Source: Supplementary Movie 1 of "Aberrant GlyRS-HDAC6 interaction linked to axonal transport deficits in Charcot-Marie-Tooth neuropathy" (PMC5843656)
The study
The authors study a mouse model of Charcot-Marie-Tooth neuropathy type 2D, caused by a dominant mutation in glycyl-tRNA synthetase (Gars P234KY/+), and ask how cargo moves along the axons of its sensory neurons.

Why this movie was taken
It is the wild-type (Gars+/+) recording, with no drug. Dorsal root ganglion neurons from postnatal day 12 mice were grown about 4 days in a microfluidic chamber, so that axons pass through microgrooves into a separate axon compartment. Nerve growth factor tagged with a red quantum dot (QD655, shown here in magenta) was added only to the axon compartment for 3 h, then rinsed off. Bright spots are QD-NGF, carried in endosomes; the axons themselves are not labelled. Live imaging at 37 °C, 100x oil objective, proximal axon segments. Single panel. The methods give 1 frame per s for 2 min; this file has 60 frames, so its exact frame interval is unsure. No clock or scale bar; which end of the frame faces the cell bodies is not stated.

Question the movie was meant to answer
How do QD-NGF spots behave over time in wild-type axons: do they move, in which direction, how fast, and do they pause?

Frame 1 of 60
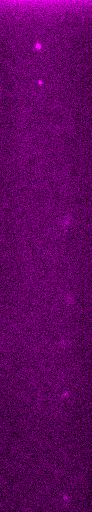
Sensory axons from dorsal root ganglia are carrying NGF inward from their distal ends. NGF was supplied only in the axon compartment, so quantum-dot signal in these proximal segments must have been taken up distally and hauled here, barring leaks or dots stuck to the surface. From other work, NGF binds TrkA at the terminal, the complex is endocytosed, and cytoplasmic dynein with dynactin pulls the resulting signaling endosome along microtubules, whose plus ends point distally in axons, toward the soma. There the signal supports survival and gene expression. Kinesins bound to the same organelle, microtubule obstacles or motor detachment can cause pauses or brief reversals.

This wild-type recording sets the healthy baseline for direction, speed and pausing, against which the Gars mutant can be judged.

At the start, cargo is sparse and discrete: two bright endosomes lie one behind the other, and several fainter ones are strung out farther along, displaced to one side. They could sit in a second axon or farther along the same, slanting one; the axons are unlabelled, so one frame cannot tell. The brighter endosomes probably carry more dots or sit in better focus; dot blinking also makes brightness a poor count of NGF. One frame also cannot show which endosomes are moving, or which way the soma lies; a shared direction of travel would suggest the latter.

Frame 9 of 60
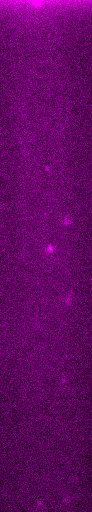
Dynein is probably driving the moving endosomes here, since all the clear movers in this wild-type axon path travel the same way, toward the brightly glowing end of the segment. Because NGF was supplied distally, that end is probably nearest the soma. The two lead endosomes advance at different speeds: the follower gains on the leader, goes dark for two frames, and then their signals overlap before two spots resolve again, so this looks like passing or close approach rather than fusion. Progress then slows near the edge of view. Behind them, at least two more endosomes come up the same slanting path, one covering almost a fifth of the visible length in five frames without reversing, though brightness flickers enough to make some identities uncertain.

Not all cargo shares this pace. Two diffuse spots just to the side of the path stay put, perhaps paused cargo or surface-stuck dots. Farther distally, on the path itself, another endosome sits nearly still until about frame 6 and then begins creeping in the shared direction, about 2.5% of the visible length by frame 9. That restart suggests a pause in transport, perhaps ended by motors re-engaging with the microtubule.

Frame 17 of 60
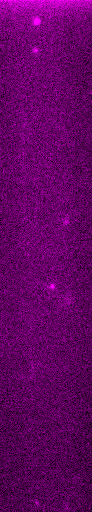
Dynein-driven transport remains mostly one-way and brisk. The bright endosome and the fainter one ahead of it, both midway along at frame 9, each advance roughly a third of the visible axon toward the presumed soma side, covering about 3 to 6% of its length per frame. Near the exit, three endosomes become two between frames 16 and 17. Steady progress with the leader leaving explains this, but their brightness fits equally well with the leader stepping back about 2% while the next one stays still.

Another endosome, the one that had been creeping, moves in bouts: it advances to about frame 13, stops completely for the next two frames, then accelerates to about 3% and 5.5% per frame. Such changes could reflect motors detaching and re-engaging, or a cleared obstacle.

The two diffuse spots have not moved while cargo passes alongside, so they do not block this track. They may be stalled cargo or surface-stuck dots. At the distal edge another endosome hovers within about 2% without making headway, so not all cargo that has come this far is running. On a line to one side, new spots appear too intermittently to follow reliably.

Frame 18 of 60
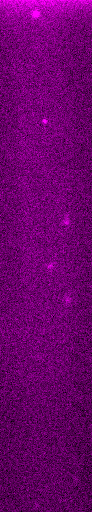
Retrograde transport continues along the busy axon path: the stop-start endosome that accelerated earlier advances another 4% or so of the visible length, passing between the two stationary spots. It dims as it goes, probably from quantum-dot blinking or a focus change rather than loss of NGF. Those two spots still hold position.

Nearer the presumed soma side, two endosomes become one close to the exit. Either the rear one caught up with or replaced a departing leader, or the leader crept forward while the follower went dark.

A bright spot also appears farther back on this path, where none was visible one frame earlier. It could be the follower jumping backward, but that would take about 14% of the visible length in one frame, well above the 3 to 6% steps seen before. An endosome whose dot had been dark is more likely, so this is not good evidence for kinesin-driven reversal.

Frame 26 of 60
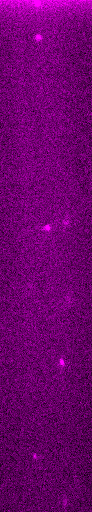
Dynein-driven transport stays mostly retrograde, but in this healthy axon it comes in bouts of movement separated by pauses. The stop-start endosome waits until about frame 21, then advances about 7 to 8% of the visible length by frame 25 and barely moves into frame 26. Brief loss of productive dynein engagement or a local obstacle could explain these pauses.

Farther distally, one endosome covers almost a fifth of the segment in four frames, speeding up from about 3 to 5.5% per frame. A neighbour only creeps before a larger final step, so the difference probably lies in each cargo's motors or track.

Cargo also uses other lines. Spots at frames 20, 22 and 25 fit one endosome running somaward at about 4% per frame beside the main path; at frame 22 it overlaps the nearer stationary spot, which brightens for that frame and then looks unchanged. On a third line, a spot at frame 23 is followed by one 7% farther distally at frame 24, which then holds still: a brief distal step, or two blinking cargoes.

Ahead, the spot that appeared at frame 18 goes dark; spots nearer the exit at plausible distances support blinking. The last shifts back about 1%, perhaps a brief reversal or a different endosome. Both stationary spots stay put.

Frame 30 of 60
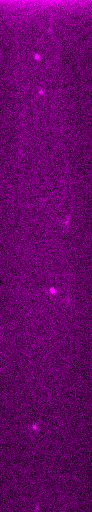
NGF endosomes in this axon are mostly still carried toward the presumed soma, but one near the exit now moves distally. It shows at frames 26, 28 and 30, dark in between, each time farther back along almost the same line, for about 4% of the visible length in total. This extends the 1% backward shift at frame 26, making a brief reversal more likely than I judged, although blinking could still hide a swap of identities. Kinesin winning a tug-of-war with dynein is one possible cause. A separate endosome just behind it stays almost still.

Farther distally, dynein probably drives the brightest endosome 14% forward, at 2.5 to 4.5% per frame; it passes a stationary spot without halting. Another, nearly paused at first, settles at a slower 1.7% per frame.

The stop-start endosome is still paused at frame 28, then disappears. A very faint spot about 5% ahead at frame 30 could mean it restarted, but this is uncertain.

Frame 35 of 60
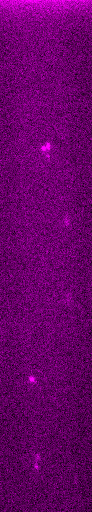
Dynein still carries most cargo toward the presumed soma, and the brightest endosome now makes the longest run since frame 30. It covers about 28% of the segment in five frames, at about 7% per frame before slowing to 3% just after drawing level with a stationary spot to one side, then speeding up again. Earlier cargo passed these spots at full pace, so the slowing need not be caused by one.

Ahead of it, a fainter endosome advances, holds for a frame, then moves on. It continues from the very faint spot at frame 30, which makes a restart of the stop-start cargo more likely.

Near the exit, the endosome that had been drifting distally disappears after frame 30 just as the near-still one behind it brightens, so it may have run back about 6.5% and drawn level, although blinking could mimic this. The brightened spot holds through frame 33, then shifts back about 2.5% and vanishes by frame 35, when three spots cluster distally. An endosome may have run back to meet the two oncoming ones, perhaps by kinesin, but that needs an unusually large 9 to 10% step, so blinking remains possible. The cluster shows crowding, not fusion.

Distally, the slower endosome nearly stalls before regaining pace, while two newcomers advance close together at 4 to 5% in the last step, perhaps sharing a track.

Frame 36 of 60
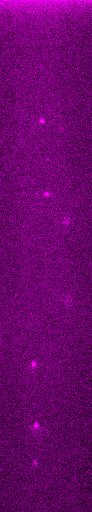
Transport along this axon path is now visibly two-way. The three-endosome cluster breaks up rather than fusing: one bright endosome resumes the dynein-type run, about 5% of the segment toward the presumed soma. A bright spot appears 7 to 9% distal to the cluster. The simplest reading is that the backward-moving endosome met the oncoming pair and kept going, since this nearly repeats the unusually large distal step inferred at frame 35. That makes a fast reversal, probably kinesin-driven, more likely than I judged, although a dark quantum dot lighting up could still mimic it. A very faint signal near the cluster's old position may be the third endosome, stalled or blinking.

Distally, the two newcomers separate: one advances 6 to 8% while the other hardly shifts, so even close neighbours are moved independently. Which one led is unclear. The slower endosome ahead continues at about 3%, and the stationary spots hold.

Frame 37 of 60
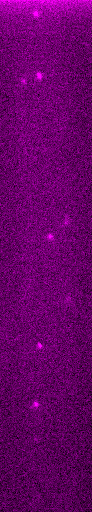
The distal run looks real now: the endosome that emerged from the cluster moves another 8% or so of the segment away from the presumed soma, continuing the last step's direction and pace. A third large step in a row is hard to explain by blinking, so kinesin-driven transport is the best guess, although motors are unlabelled. Because NGF was added distally, this cargo had probably come inward before turning back. It passes a stationary spot without halting.

Dynein probably drives the bright endosome the opposite way, at about 9% in this step, up from 5%, so opposite-going cargo moves at similar speed. Three endosomes farther distally advance about 4% each; the newcomer that hardly moved before has restarted.

Two more spots appear, one near the exit and a faint one beside the bright endosome but off its line. Neither is within a normal step of a known endosome, so dots lighting up, or for the first, entry from the soma side, are possible.

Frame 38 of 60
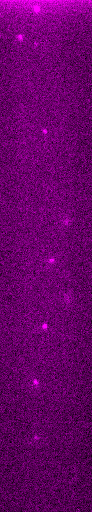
The backward-moving endosome is still running distally, its fourth large step in a row, but it slows to about 5% of the segment from 8%. This strengthens the case for sustained, probably kinesin-driven transport. An oncoming endosome, advancing about 4% in the dynein direction, is now about 13% away.

Farther distally, one endosome advances about 4% while the faint one behind it hardly moves, having progressed a frame earlier. Local motor engagement could explain this, since neighbours on the same path do not slow together.

Toward the presumed soma, the bright endosome and its faint companion both advance. Their separate lines keep them apart: the one on the main path gains about 6% and dims, while the companion to one side gains about 8.5% and brightens. The companion therefore looks like genuine moving cargo in a different track or axon, and brightness again says little about speed or NGF load. The endosome at the exit creeps forward only 1%.

A spot also appears slightly proximal to the old cluster site, a plausible place for the missing third endosome to have restarted after going dark. The two stationary spots hold.

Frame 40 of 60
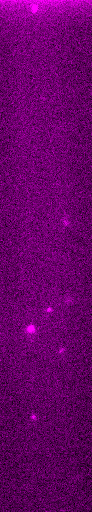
Opposing transport continues in the same narrow corridor, and the backward-moving endosome now passes an oncoming one. It moves a further 8% and then 9% of the segment distally, recovering from its slowdown. Six large steps in a row make a sustained, probably kinesin-driven run likely. The two endosomes cross between frames 39 and 40 on slightly offset lines and separate again, suggesting that they use different microtubules, or neighbouring axons, rather than colliding.

The oncoming endosome slows before they meet, from about 4% to 1–2% per frame, but with neither stopping or turning, a causal link is only a guess. Behind it, another endosome advances about 5% per frame and closes the gap, brightening strongly, more likely from focus or dot emission than gained NGF. The faint one farther distally almost goes dark, then reappears about 4% ahead.

The spot that lit up near the old cluster site moves about 3.5% somaward at frame 39 and fades, which supports its being the cluster's third endosome restarted. Near the exit, three spots become one, which then seems to advance 4%; departures and blinking cannot be separated. The two stationary spots hold.

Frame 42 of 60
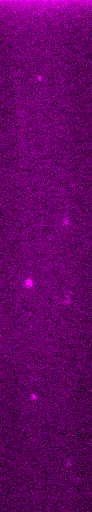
Kinesin probably still drives the backward-moving endosome, which now makes its fastest steps: about 11% of the segment distally in each frame, up from 8 to 9%, with no pause. Eight large steps in a row make this a sustained anterograde run rather than a brief reversal, and it is now roughly twice as fast as the quickest retrograde cargo in view. It follows the same slanting line that somaward endosomes used earlier, so this axon, or a tight bundle of axons, carries NGF both ways.

That endosome's oncoming partner stays slow, at about 1.3%, even after the two have separated widely. This weakens the idea that mere proximity slowed it; its own motors or track are likelier causes. The bright endosome behind draws level on an offset line and keeps going at 4 to 5%, so the slow one does not block it. The slow one then vanishes, probably through blinking. Farther distally, another advances only about 2% per frame.

The exit endosome has probably left. A spot well behind it, probably the third cluster endosome, reappears about 6% ahead of where it faded at frame 39 and then creeps about 1% somaward. The two stationary spots hold.

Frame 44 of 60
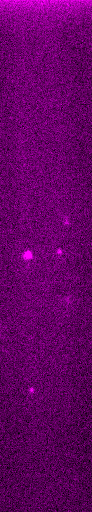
Kinesin probably carried the backward-moving endosome right across the rest of this segment: it takes a ninth large distal step, about 7% of the visible length (down from 11%), and is gone a frame later. With only 2 to 3% left ahead of it, leaving the field at its usual pace is the simplest explanation, and no turn back toward the soma was seen.

Dynein-type transport continues in the other direction, unevenly. The brightest endosome advances about 4%, then only 1%. Beside it, on a separate line, an endosome lights up and gains nearly 4%, drawing slightly ahead. It is probably the slow oncoming cargo that went dark, now moving faster, which suggests that its slowness was temporary. Farther distally, one endosome slows from about 1% to almost a halt.

The somaward creeper moves 1.6% and then vanishes too far from the exit to have left in a normal step, so it probably went dark. The two stationary spots hold.

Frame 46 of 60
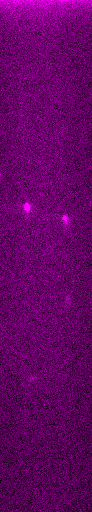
Dynein probably re-engages fully on two cargoes here, so all visible movement is again toward the presumed soma. The brightest endosome, which had slowed to about 1% of the segment per frame, advances nearly 4% and then 5.5%, so its slowing was brief. Farther distally, the endosome that had almost halted stays still for one more frame, then moves about 2% as it dims. These two restart a frame apart, which favours local control of each cargo's motors over an axon-wide signal.

The smaller endosome that had drawn slightly ahead goes dark at frame 45. A bright spot at frame 46, about 6% ahead and just beside the nearer stationary spot, fits its earlier pace of 3 to 4% per frame. The stationary spot seems to persist as a fainter tail, so this is probably passing cargo overlapping it rather than fusion, although brightening of the stationary spot could contribute. The other stationary spot holds, and no distal run is visible.

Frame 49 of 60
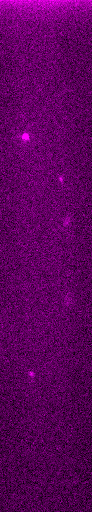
Dynein probably carries both leading endosomes on toward the presumed soma, but only one needs a pause. The brightest runs steadily, at about 4 to 5% of the segment per frame, so its earlier slowing left no lasting effect. Its smaller companion stalls for a frame at the nearer stationary spot, then pulls away by about 2.5% and 5.5%, dimming in the last step. The stationary spot is left behind in its old place, which confirms that the two overlapped without fusing. A local obstacle or temporary motor detachment could explain the stall; since other cargo passed stationary spots without halting, any obstruction is not absolute.

Farther distally, the endosome that had restarted makes little headway: it shifts back less than 1%, moves forward by slightly more, then nearly stops. The backward shift is too small to call a reversal. A spot near the exit appears only at frame 47, perhaps the dark creeper relighting. The other stationary spot holds.

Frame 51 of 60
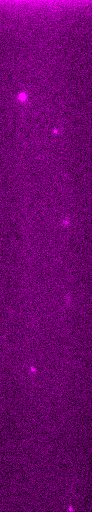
Dynein probably keeps both leading endosomes in steady runs toward the presumed soma. The brightest advances just under 4% of the segment in each frame, while its smaller companion covers about 4% and then 5%, narrowing the gap between them. The companion's stall at the stationary spot was therefore brief and left it fully able to move. Its brightening and later dimming do not track its speed, so they are more likely blinking or focus than a change in cargo.

Farther distally, the endosome that had nearly stopped creeps about 0.5% per frame in the same direction. Weak motor engagement or a local obstacle could hold it back, but nothing here separates the two.

A spot also appears at the distal edge at frame 51, probably new cargo arriving from the axon terminals. A dark dot relighting, or the distally running endosome turning back after it left, is also possible until its direction is seen. The two stationary spots hold, and no distal run is visible.

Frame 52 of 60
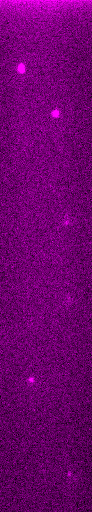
The stalled distal endosome now turns back, so opposing motors may be contesting it. After creeping somaward at about 0.5% of the segment per frame, it shifts about 2% distally, more than its earlier backward wobble. Kinesin briefly winning over dynein would explain both the poor progress and the reversal, and fits better than an obstacle alone, but a single step does not make a sustained run.

The spot at the distal edge proves to be moving cargo: it advances nearly 7% toward the presumed soma while dimming. It is probably a fresh arrival from the axon terminals, although the earlier distal runner returning after a turn out of view remains possible.

Dynein probably still drives the two leaders. The brightest speeds up from just under 4% to about 5.5%, while its companion slows from 5% to about 3.5%, so the gap reopens and each cargo keeps its own pace. The companion brightens as it slows, again separating brightness from speed. The two stationary spots hold.

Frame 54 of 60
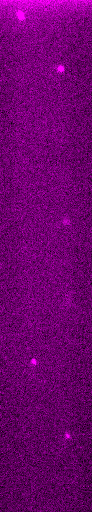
Dynein probably regains control of the cargo that had just turned back. It holds still for one frame, then moves about 3.6% of the segment toward the presumed soma, more than recovering its 2% distal shift. The reversal was therefore a single brief step, unlike the long distal run earlier. A short tug-of-war with kinesin, then a pause until dynein motors engaged productively, would explain this; slipping back while motors were loosely attached is also possible.

The newcomer from the distal edge keeps coming in, slowing from nearly 7% to about 4% and then 3% per frame. Its third somaward step in a row confirms sustained retrograde transport, though not whether it is fresh cargo.

The brightest endosome runs steadily at about 5% and is now close to the exit. Its companion surges to 6%, then drops to under 3%, so speed varies within a run even without a full pause. The two stationary spots hold.

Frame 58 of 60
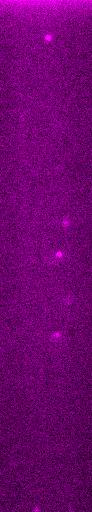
Dynein probably now has full control of the cargo that had stalled and turned back: it speeds up toward the presumed soma at about 3, 5, 6.5 and 7% of the segment per frame. It passes a stationary spot without slowing, dimming beside it and brightening again beyond. Its long stall was therefore temporary, and the endosome and its motors remained fully able to move. More dynein motors engaging, or kinesin letting go, could explain the acceleration, but a cleared obstacle would look similar.

The newcomer behind it also recovers, from 3% to about 4–5% per frame. The brightest endosome is gone by frame 55; with only about 3% left to travel, it most likely left toward the soma. Its companion slows to 1–2% per frame but never stops. The brightest kept about 5% on its way out, but along a separate line, so whatever slows the companion is not shared across the lines here; a slow stretch of its own track remains possible.

A faint spot at the distal edge in frame 58 may be another arrival, its direction still unknown. The two stationary spots hold.

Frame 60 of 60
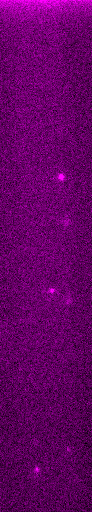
Dynein probably ends the movie as it began, carrying all the clearly moving NGF endosomes toward the presumed soma. The cargo that once stalled and turned back slows to about 4.5% of the segment per frame, then jumps nearly 11% past a stationary spot. This matches the fastest distal steps at frame 42, so anterograde travel was not inherently faster. Synchronized motors or a brief release from drag are possible, but one step cannot tell.

The slow companion recovers to 3.5% and is gone by frame 60, probably out toward the soma. The endosome following the formerly stalled cargo advances 5.5% and then 3%, passing the other stationary spot. The distal-edge spot proves to be another inbound endosome, moving about 1% and then 6.5%; a faint neighbour's direction is unclear.

Overall, these wild-type axons show mostly retrograde, stop-start transport with rare reversals, one of them long. The two spots that never moved may be surface-stuck dots, and without a scale or sure timing, absolute speeds cannot be given.

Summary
Sensory neurons take up NGF at their distal axons and carry it in signaling endosomes toward the soma, where it supports survival and gene expression. In other work, dynein drives this transport along microtubules. Here, most moving endosomes travel one way throughout frames 1–60, presumably somaward because NGF was added only distally. They follow at least three repeated lines. Individual cargoes start, slow and stop independently: one stop-start endosome pauses at frames 13–15, 18–21 and 25–28, while the brightest runs about 28% of the segment in frames 30–35.

Transport then becomes two-way. A distal drift near the exit (frames 26–30) may precede a sustained distal run, which probably starts at frames 33–35, is clear from 36 to 43, passes oncoming cargo at 39–40 and leaves by 44. Another endosome nearly stalls, steps back at frame 52, then accelerates somaward through frame 60. Two spots never move and may be surface-stuck dots; a third signal hovers at the distal edge until the late twenties. Clusters and overlaps at frames 22, 35 and 46 separate again, giving no evidence of fusion.

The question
The movie answers this partly. QD-NGF spots move, mostly in one direction, inferred to be retrograde (for example frames 9–17, 30–35 and 46–60). Steady runs usually cover 3–7% of the visible length per frame, with creeping below 2% and a maximum near 11%. They do pause, as at frames 18–21, 44–45 and 53, and resume. Clear reversals are rare: one brief (frame 52) and one long distal run (frames 36–43); smaller distal shifts at frames 23–24 and 26–30 could be blinking. Stop-and-go motion with a minority of anterograde vesicles also occurs when labelled NGF is given to axon tips of rat sensory neurons (PMC4735336).

Absolute speeds cannot be given without a scale or certain frame interval. Blinking makes some identities and pauses uncertain, soma direction is inferred, and no mutant is shown for comparison.

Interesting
First, an NGF endosome runs distally across much of the segment (frames 36–43), along the line that somaward cargo used before and uses again later. It could be returning toward the terminals in the same axon, or travelling in a closely bundled axon that loops back. In other work, Rab11 organelles and KIF1A carry TrkA anterogradely (PMC6282995). The run is fairly certain, its origin less so. Axon labelling, TrkA with Rab7 or Rab11 markers, and kinesin inhibition would test this.

Second, one endosome nearly stalls, steps back, then accelerates to nearly 11% per frame (frames 49–60). This suggests a motor tug-of-war resolved in dynein's favour; confidence is moderate, since a cleared obstacle could look similar. Faster imaging with a non-blinking label, optical-trap force measurements and partial dynein inhibition could separate these.

Third, opposing cargoes pass on offset lines (frames 39–40), and the oncoming one then crosses to the other side of the runner's line. Neighbours also pause independently. This suggests separate microtubules and local control of motors, but crossing neighbouring axons are equally possible, so confidence is low to moderate. Membrane labelling with super-resolution microtubule imaging would distinguish them.

